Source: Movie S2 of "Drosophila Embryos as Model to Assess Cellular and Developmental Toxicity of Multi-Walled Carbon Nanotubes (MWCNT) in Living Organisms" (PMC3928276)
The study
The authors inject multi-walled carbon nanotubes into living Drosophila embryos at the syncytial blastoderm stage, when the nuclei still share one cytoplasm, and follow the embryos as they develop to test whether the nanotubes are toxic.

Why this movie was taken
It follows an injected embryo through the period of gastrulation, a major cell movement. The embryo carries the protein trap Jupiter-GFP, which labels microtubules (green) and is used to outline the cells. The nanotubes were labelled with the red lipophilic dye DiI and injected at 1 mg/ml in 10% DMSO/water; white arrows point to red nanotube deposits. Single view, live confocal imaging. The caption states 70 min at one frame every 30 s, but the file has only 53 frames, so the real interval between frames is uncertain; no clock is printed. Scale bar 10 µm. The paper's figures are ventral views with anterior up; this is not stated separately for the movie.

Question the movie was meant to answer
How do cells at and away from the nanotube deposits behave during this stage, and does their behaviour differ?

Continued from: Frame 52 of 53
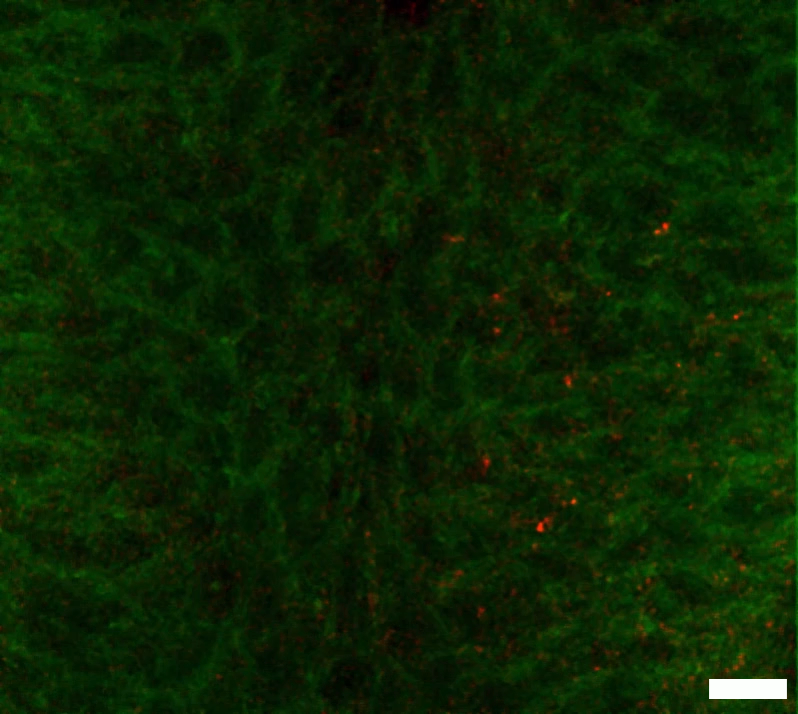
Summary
At the start, the embryo's surface is a sheet of interphase-like cells whose Jupiter-GFP microtubules ring probable nuclei, often with two brighter centrosomal caps. Up to about frame 15 the cells hold position, while rings come and go, probably as nuclei shift relative to the optical plane. DiI-labelled deposits wander or sit confined among them.

From about frame 16 both flanks converge, slowly at first and clearly by frames 22–29. By frame 36 a central strip, probably mesoderm, has narrowed to a fine meshwork and begun to sink, and a groove spans the view by frame 37. In other embryos, apical actomyosin constriction drives this folding. The lips meet along most of the midline by frame 45, and the anterior wedge (if anterior is up) mostly closes by frame 46. Both flanks and the seam then slide posteriorly while the tissue narrows, consistent with early germband extension.

Bleaching and movement advance in single and double steps, so the frames are unevenly spaced and cover about 71 scan intervals. That makes about 70 min at 1 min per interval, or 36 min at 30 s. Convergence to closure then takes about 40 or 20 min. The caption's duration favours the longer value, but the roughly 11 min constriction phase reported elsewhere (PMC4846315) fits the shorter one better.

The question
In this embryo, cells near and away from deposits behave alike as far as one plane can show. They keep similar microtubule rings early (frames 1–15). Tissue at the level of the haze narrows as much as tissue elsewhere before folding (5.5 against 4–6 µm in frames 15–22, 13–14 µm at all levels in frames 22–29). Haze-bearing tissue enters the furrow and seam (36–46), and the deposit-rich right flank later narrows to the same degree as the left (45–52).

The anterior part folds and closes later than the middle, but tissue anterior to the haze lags as well, so this looks regional. Dim GFP, one optical plane, no control at this stage and uncertain deposit location limit the comparison. Division cannot be compared because I saw no clear spindles.

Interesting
1. The furrow appears first at the lower end and closes toward the anterior. In other embryos it deepens at mid-embryo and spreads to the poles (PMC9187723), so position along the body must be matched before blaming nanotubes for a delay. Confidence is moderate. Vehicle and dye-only embryos imaged at the same axial level would test it.

2. Deposits move with their surroundings: some stay within 1–2 µm near the still midline (22–29), one on the left drifts inward with its cells (23–27), and several travel steadily on the right (45–52). They are probably trapped in or between cells. Confidence is moderate for being carried and low for location. A membrane marker with three-dimensional tracking would separate intracellular from intercellular deposits.

3. Bright centrosomal spots fall to about half to two-thirds of their density on both flanks between frames 36 and 45. This may be the switch from centrosomal to non-centrosomal microtubules described elsewhere (PMC12697561), proceeding alike with and without deposits, or a deeper optical section. Confidence is low. A centrosome marker in z-stacks would decide.

